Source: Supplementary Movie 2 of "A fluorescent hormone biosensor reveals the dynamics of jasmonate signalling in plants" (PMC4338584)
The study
The authors build a fluorescent sensor of jasmonate (JA) perception, Jas9-VENUS, and use it to follow responses to hormone treatments and stresses in living Arabidopsis thaliana seedlings.

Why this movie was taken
To test the sensor on a local stress. The root of a seedling was treated with 10 µM isoxaben, an inhibitor of cellulose biosynthesis that perturbs the cell wall and causes mechanical stress. Left panel, yellow: Jas9-VENUS, a nuclear-targeted VENUS fused to the Jas motif of JAZ9, made from the constitutive 35S promoter and designed to be degraded when bioactive JA is perceived, so a lower signal would mean more JA perception. Right panel, red: H2B-RFP, a nuclear histone marker under the same promoter, used as the reference for ratios. Both panels show the same root. Confocal time-lapse; the printed clock runs from 0 to 160 min over 161 frames (about 1 min per frame if evenly spaced). No scale bar is visible in the frames supplied. No mock-treated root is shown.

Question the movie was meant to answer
Does the sensor signal change relative to the reference after isoxaben, and if so when and where in the root?

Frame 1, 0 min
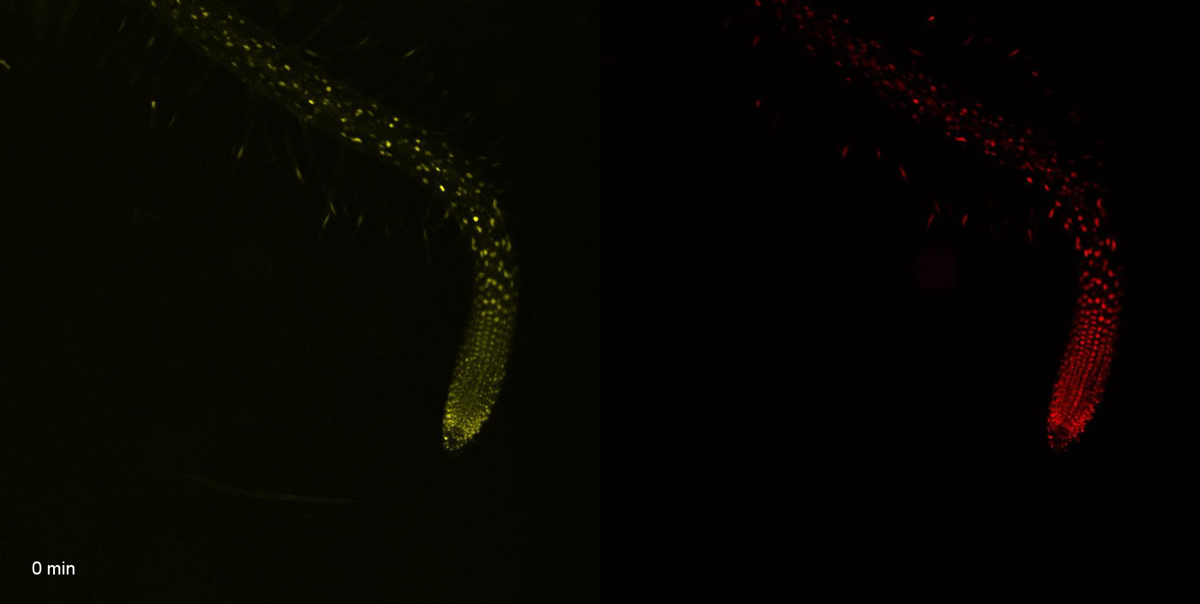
This Arabidopsis root carries its developmental history along its length. Dividing cells at the tip form tight files of nuclei, the nuclei spread apart where cells enter rapid elongation, and in the mature zone spindle-shaped nuclei lie out in the root hairs.

Elongating cells withstand turgor with cellulose laid down by synthase complexes in the plasma membrane. Isoxaben blocks this synthesis, so the weakened wall should be strained most where cells expand fastest. In other work, such wall damage raises jasmonate. Bioactive JA-Ile then joins the receptor COI1 to the Jas motif of JAZ repressors, which are ubiquitinated and destroyed by the proteasome, freeing transcription factors such as MYC2. Jas9-VENUS borrows that motif, so its loss relative to stable H2B-RFP would report JA perception.

At 0 min Jas9-VENUS is still present in nuclei from the tip to the root-hair zone, so any JA already in these cells is not enough to clear the sensor. The two markers are not evenly matched: H2B-RFP is strong throughout the meristem, while VENUS is weaker in its upper part and brighter near the tip and in some mature nuclei. That may reflect expression, turnover or tissue depth, so each zone must be compared with its own starting ratio.

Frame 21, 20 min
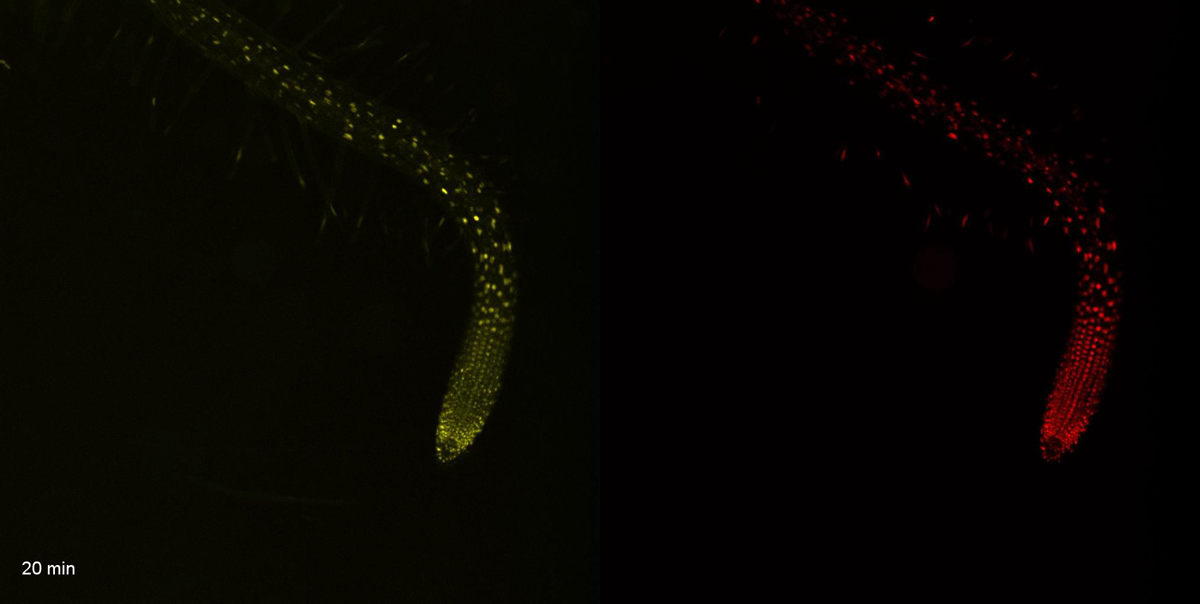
The root is still elongating and shows no clear jasmonate response in its first 20 min. The mature nuclei and root hairs stay almost in place while the tip advances steadily by roughly a quarter of a root width. Growth therefore comes from the elongating cells in between, which push the intact meristem files forward.

Continued expansion means that turgor is still stretching the walls. In other work, isoxaben clears cellulose synthase complexes from the plasma membrane within tens of minutes, but cellulose already laid down keeps bearing load. Wall strain is probably only starting to build as expansion outruns reinforcement.

Jas9-VENUS remains nuclear from meristem to root-hair zone, and its small brightness changes are not a clear, zone-specific loss relative to H2B-RFP. Added jasmonate can clear such sensors within this time in other work, so the delay probably lies upstream, in wall weakening, its detection or JA-Ile synthesis. Slow drug uptake or a change too small to see could also explain it.

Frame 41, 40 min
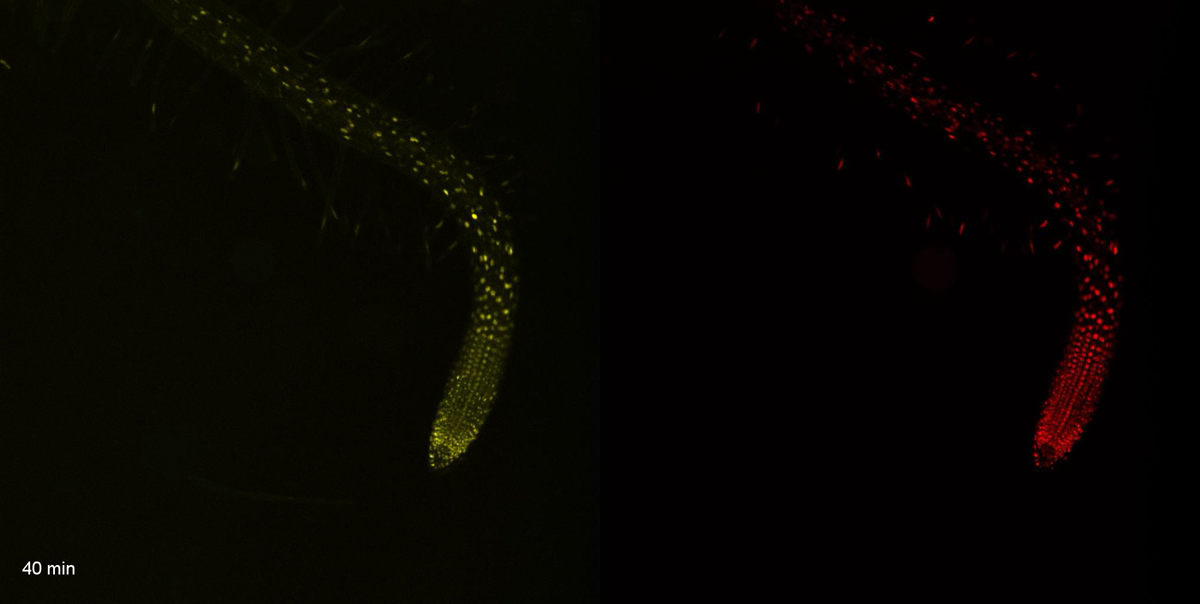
The root keeps elongating, but already more slowly: the tip advances by about a fifth of a root width, roughly three quarters of its pace in the first 20 min, while the mature nuclei hardly shift. The walls in between are therefore still yielding to turgor. The slowing could be early growth restraint from isoxaben, but handling stress or the root settling could also cause it without a mock-treated root. In other work, isoxaben-treated cells swell and elongate less within the first few hours (PMC7618880); no such swelling is visible yet. Hair growth also appears to continue: where young hairs emerge, nuclei shift outward from the root flank. In other work, actin carries the nucleus into a growing hair (PMC13596882).

Jas9-VENUS persists in meristem and elongating nuclei. Mature nuclei above the bend are dimmer than at the start, by roughly a quarter relative to H2B-RFP, which holds overall. That could be a small, early rise in JA perception in older tissue, but these nuclei also shift and a focus difference between the two markers could contribute, so I treat it as a hint.

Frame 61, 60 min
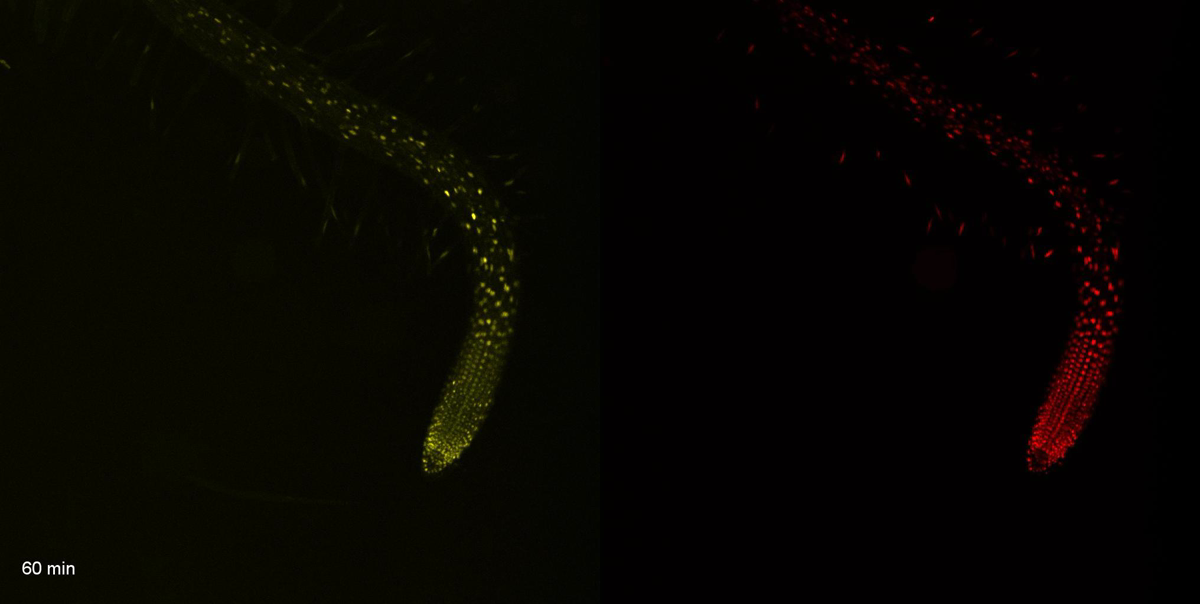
The root's growth zone is still working an hour into isoxaben, though its pace has fallen further, to about three fifths of the starting rate. The tip advances by about a sixth of a root width as nuclei leaving the meristem spread farther apart. The walls are therefore still yielding mainly along the root axis; the elongation zone shows no obvious bulge, so older, transversely aligned cellulose probably still restrains sideways expansion. In other work isoxaben raises reactive oxygen in roots within 30 min (PMC6994178), so stress signalling could already be under way here, although nothing in this movie reports it.

The young hair cells strengthen the earlier hint of growth: two nuclei beside the bend move steadily outward from the flank, consistent with nuclei following advancing hair tips.

Mature nuclei and hair nuclei stay dim in Jas9-VENUS, about a quarter to a third below their starting level relative to H2B-RFP, which holds there. Weak JA perception in older tissue could do this, but so could a shift in focus that affects the two markers differently. VENUS persists in meristem and elongating nuclei, so any JA-Ile made so far has not cleared the sensor where wall strain should be greatest.

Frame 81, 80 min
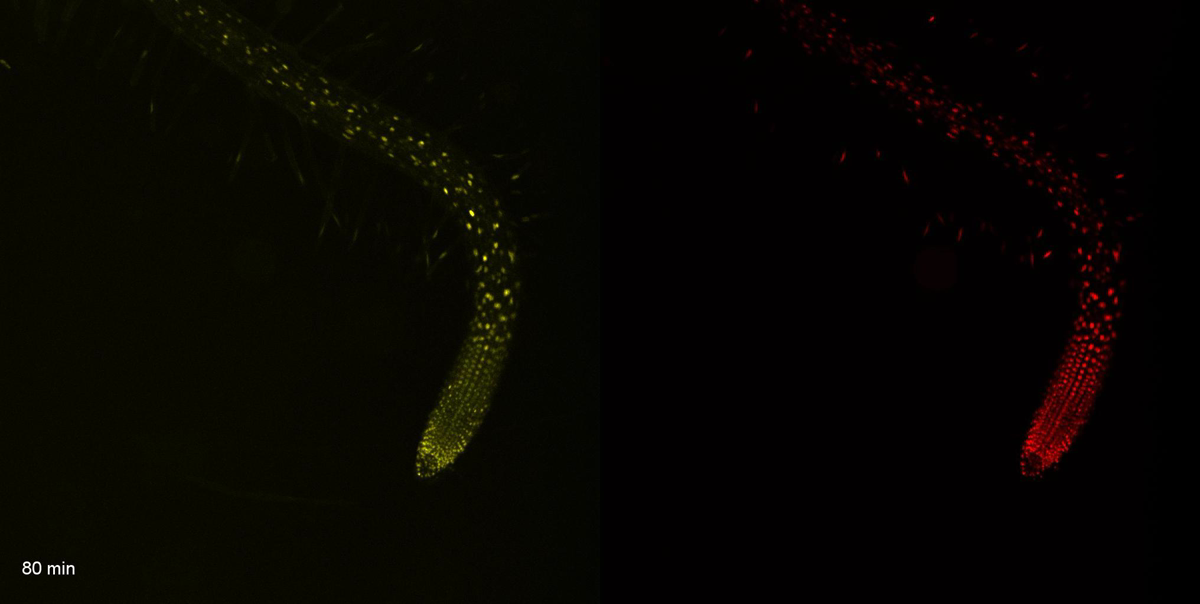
The root keeps lengthening 80 min into isoxaben, at a little over half its starting pace, and still shows no clear rise in jasmonate perception. Its tip moves forward by about a sixth of a root width, while mature nuclei stay nearly fixed. Expanding cells therefore still keep enough turgor and wall yielding to push the meristem ahead. Growth lost most pace in the first hour and is easing only slightly now, so the slowing came on early and gradually; isoxaben could be restraining growth, but an untreated root might drift similarly.

The meristem files remain ordered and the elongation zone does not bulge clearly, so older cellulose probably still limits sideways growth. On the outer side of the bend, hair nuclei continue to creep away from the flank, suggesting that tip growth also persists.

Jas9-VENUS remains in meristem and elongating nuclei. In the mature zone and hairs it stops falling and, just above the bend, begins to recover relative to H2B-RFP. The earlier dip was therefore shallow and partly reversible, as a weak, passing JA signal or a focus drift would produce, and it did not grow into sensor clearance.

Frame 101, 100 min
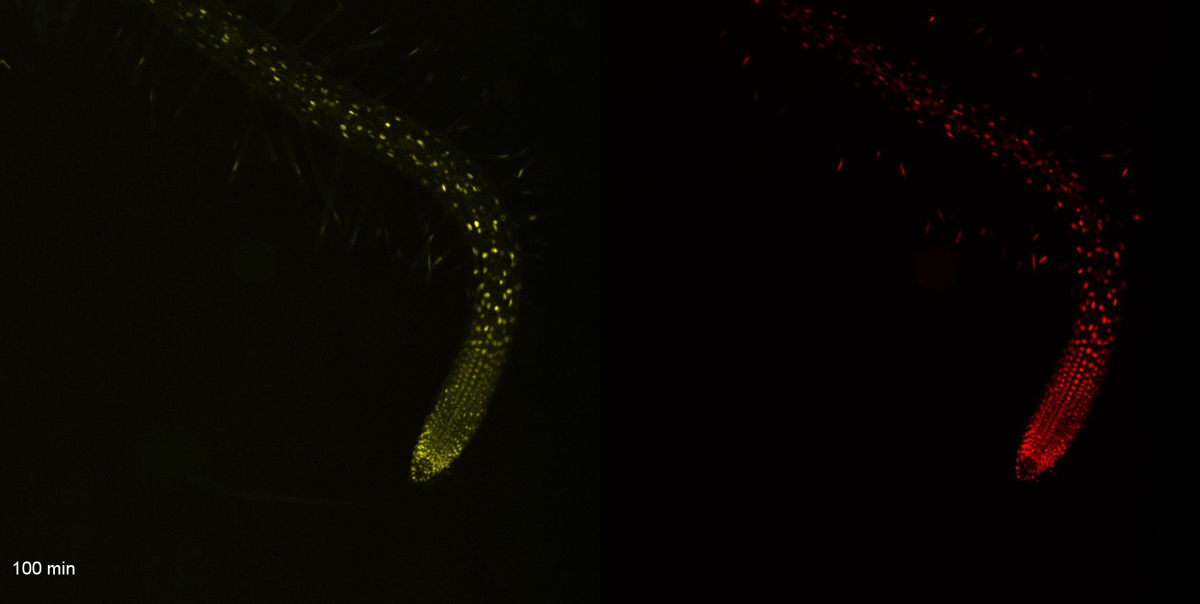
The root's elongation continues to ease, to about half its starting pace, and there is still no clear jasmonate response. The tip creeps forward by roughly a seventh of a root width, compared with about a quarter in the first 20 min. In other work, growth restraint after cellulose loss is partly active and needs the wall-integrity receptor kinase THESEUS1 (PMC5853656). Such signalling could act here before much JA is perceived, but without a mock-treated root, imaging stress or normal drift remains possible.

The elongation zone does not widen visibly, so the slowdown has not turned into sideways swelling. Hair nuclei outside the bend keep moving outward, so tip growth there appears to continue, arguing against a general collapse of turgor.

Jas9-VENUS stays nuclear in the meristem, elongating cells and around the bend. In elongating nuclei it is as bright as at the start or slightly brighter, and the mature zone just above the bend keeps recovering. Sensor supply is thus matching or exceeding its loss after 100 min of imaging, which argues against cumulative bleaching and against a slow hidden build-up of degradation in the growth zone.

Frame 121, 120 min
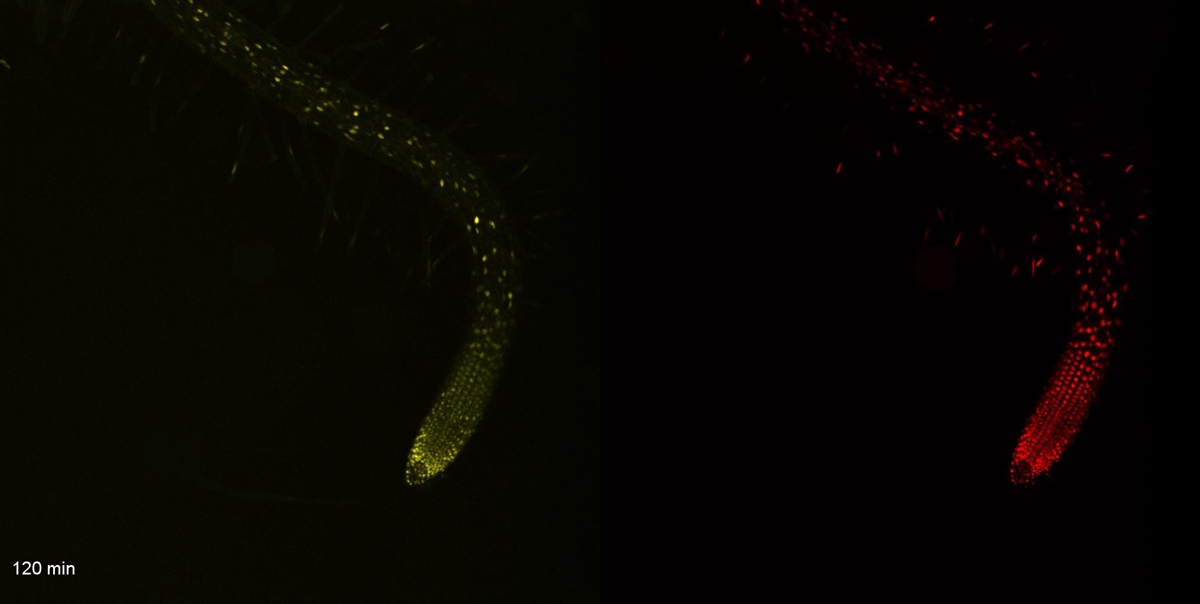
The elongating cells now show the first convincing sign of jasmonate perception. From about 112 min, Jas9-VENUS fades progressively in nuclei from the meristem's shoulder to the bend, and by 120 min that zone has lost about half its sensor. H2B-RFP stays strong there, so a focus shift or loss of nuclei is unlikely. Hair nuclei near the bend also lose VENUS but keep RFP, and the mature zone just above the bend begins to follow within a few minutes. VENUS near the tip does not fall at all yet, and the oldest nuclei hold most of theirs, which argues against uniform bleaching.

After nearly two hours of delay, the sensor in the first-responding nuclei halves in roughly seven minutes. That fits a slow upstream phase, probably wall strain building until JA-Ile synthesis rises, then rapid COI1-dependent degradation of the sensor. The responding zone includes the cells whose expanding walls most need new cellulose.

The tip still creeps forward by about an eighth of a root width, without obvious swelling. Slowing therefore began well before visible sensor loss, so JA perception is unlikely to be its initial cause.

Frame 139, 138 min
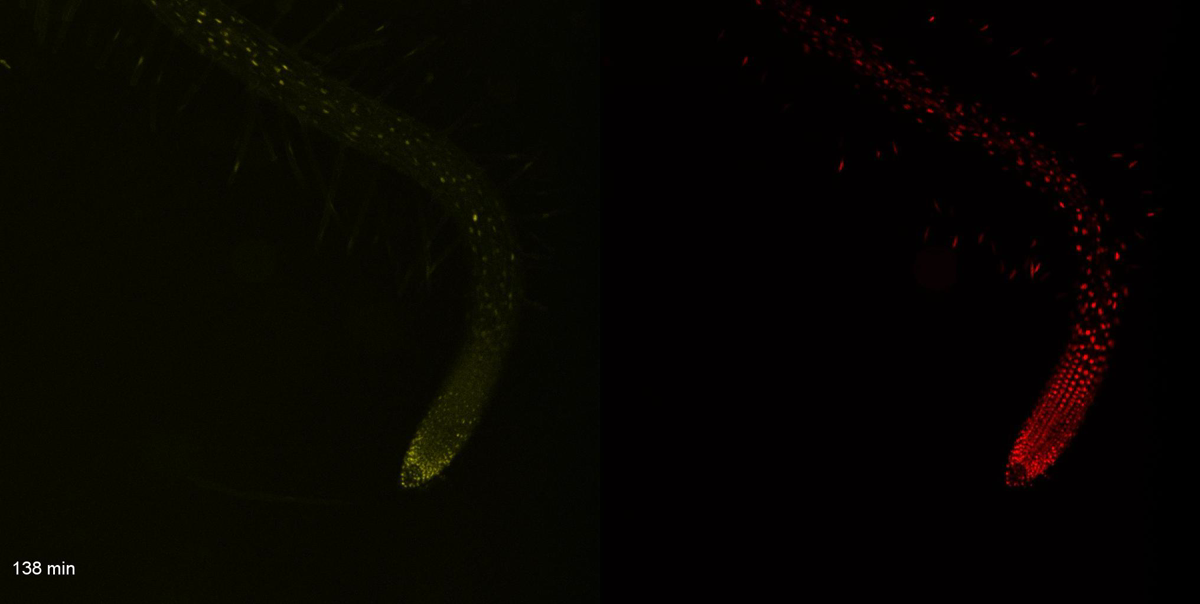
The root's jasmonate response now deepens in the elongation zone and extends both ways. Jas9-VENUS falls by about four fifths in upper-meristem and elongating nuclei by 130 min, leaving only a faint haze. The mature zone just above the bend is only a few minutes behind, and still older nuclei follow. Toward the tip the loss moves more slowly through the meristem: nuclei about three root widths from the tip halve near 122 min, those about one and a half widths away near 138 min, and the tip itself only begins to dim at about 130 min.

H2B-RFP stays strong in the same files, so the nuclei are intact and the sensor is lost selectively. Because 35S should keep supplying sensor, degradation must be outrunning synthesis, consistent with JA-Ile driving COI1-dependent turnover. This graded order could reflect moving hormone or precursor, or distant cells making JA-Ile later; this movie cannot separate these. One nucleus at the bend stays bright after its neighbours fade, but it starts beyond the detector's range, so part of its loss is hidden; it too dims after about 128 min.

The tip keeps advancing, by about an eighth of a root width and no more slowly than just before, without clear swelling. Rising JA perception thus brings no abrupt further drop in growth. Without a mock, imaging stress remains a possible contributor.

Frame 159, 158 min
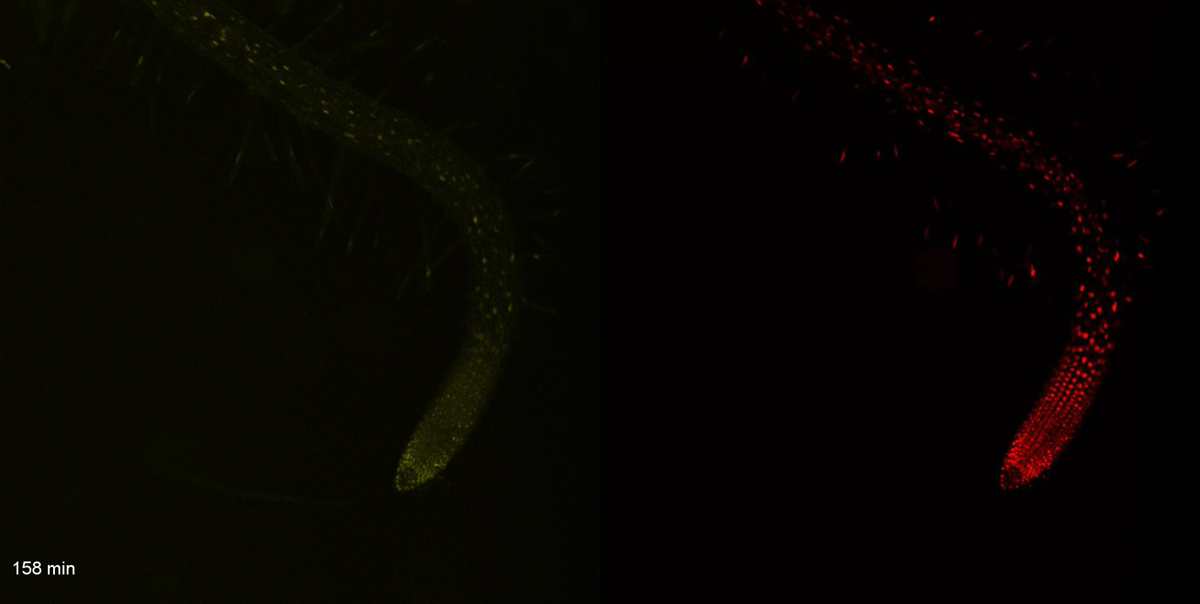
The jasmonate response now reaches the root tip, while the root goes on elongating slowly. Jas9-VENUS dims steadily in the meristem and cap, the last region to respond, until the tip keeps about two fifths of its earlier sensor; the bright nucleus at the bend fades too. H2B-RFP stays strong in the same meristem files, so sensor is still being lost selectively. This late decline could reflect JA-Ile arriving from elongating cells, or later synthesis or weaker perception in tip cells. The nuclei still visible in the meristem lie mostly near the tip and along its flanks.

Some nuclei around the bend and in nearby hairs still show VENUS, a few perhaps more distinctly than at 138 min. Clearance is therefore incomplete, and resupply from 35S may be starting to match degradation there, though a small focus change could look similar.

The tip advances by about an eighth of a root width, little different from the previous 40 min, without obvious swelling, while outer hair nuclei still creep outward. Growth has therefore settled at about half its starting pace and is not arrested even though most cells now perceive JA. Overall, sensor loss begins near two hours around the elongation zone and then spreads. Attributing it firmly to isoxaben needs a mock-treated root.

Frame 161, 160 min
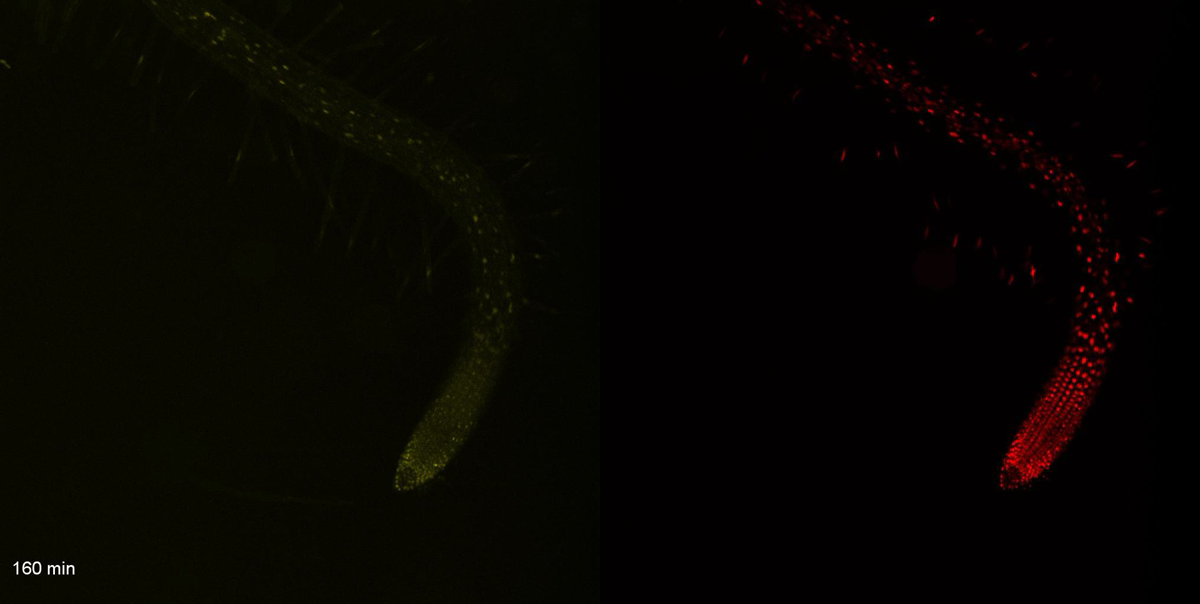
The root does not visibly change in these last two minutes, so the jasmonate response neither reverses nor completes by the end of the movie. Jas9-VENUS stays low in the upper meristem and elongating cells, while the same files keep strong H2B-RFP. Sensor there has stayed near its floor for about half an hour, so degradation is probably still holding down 35S-driven supply, as sustained JA-Ile perception would; slow sensor resynthesis after a shorter pulse could look the same.

Some VENUS remains in nuclei at the tip, around the bend and in the mature zone. At the tip the response began last, and older cells may perceive less JA-Ile; two minutes is too short to tell whether their level is steady or still falling.

The tip makes no measurable advance, but at the recent pace little would be expected in two minutes, and the elongation zone does not swell. In this root, then, growth slows to half its pace before the sensor visibly falls and changes little afterwards, so JA perception probably follows wall stress rather than starting the slowdown, though without a mock-treated root isoxaben's role remains an inference.

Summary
Elongating root cells need new cellulose to hold their walls against turgor. Isoxaben blocks its synthesis, and in other work this wall stress raises jasmonate (PMC6994178). JA-Ile then joins COI1 to the Jas motif, sending JAZ proteins, and here Jas9-VENUS, to the proteasome, while H2B-RFP remains.

For about 110 min the root kept Jas9-VENUS in nuclei from tip to root-hair zone; only mature tissue and hairs showed a shallow dip, deepest near an hour, that at least partly recovered. Elongating cells meanwhile pushed the meristem forward, slowing mostly in the first hour and settling at about half the starting pace by 100 min, with no visible swelling. From about 112 min, nuclei from the meristem's shoulder to the bend lost sensor, half of it by 120 min and about four fifths by 130 min. The loss spread into older tissue within minutes and through the meristem more slowly, reaching the tip from about 130 min. H2B-RFP stayed strong, so sensor loss was selective. The long delay probably covers drug uptake, wall strain and JA-Ile synthesis. Clearance remained incomplete at 160 min.

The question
Largely answered for when and where. Relative to H2B-RFP, Jas9-VENUS begins to fall at about 112 min in the meristem's shoulder and elongation zone and halves there by about 120 min. It halves around the bend and just above it at about 122 min, in older mature tissue at about 126 to 140 min, in the lower meristem near 138 min and at the tip near 145 min. At the end about a fifth remains in the elongation zone and two fifths at the tip. VENUS held or rose in growing cells through 110 min of the same imaging, and the tip was not saturated, so neither bleaching nor display limits explains the order. This fits JA perception, though reduced sensor synthesis could contribute. No mock-treated root is shown, so isoxaben's causal role is not established.

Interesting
Growth loses half its pace before the sensor falls, then hardly changes as JA perception rises. Wall-integrity signalling may restrain elongation independently of JA, although handling stress or bending could affect tip displacement. Sure of the order, unsure of the cause; compare growth in mock-treated, *coi1* and *the1* roots.

The loss spreads both ways from the elongation zone, and the tip responds last, nearly 20 min after the first cells. JA-Ile or a precursor may move, or tip cells may make or perceive it later. Sure of the order, unsure of the mechanism; apply JA locally, and check with a COI1-insensitive Jas9 sensor and a JA-synthesis mutant such as *aos*.

The early dip in mature tissue, roughly a quarter to a third, might be a weak, passing JA signal from handling. Tentative, since a focus difference between markers could mimic it; repeat with depth stacks and a mock treatment.

Some nuclei just below the bend look more distinct at 160 than at 138 min. JA-Ile catabolism could be letting 35S-driven sensor recover, so perception may already be easing locally. This is tentative, since focus could mimic it; image longer, track single-nucleus ratios and test mutants in CYP94 enzymes that inactivate JA-Ile.

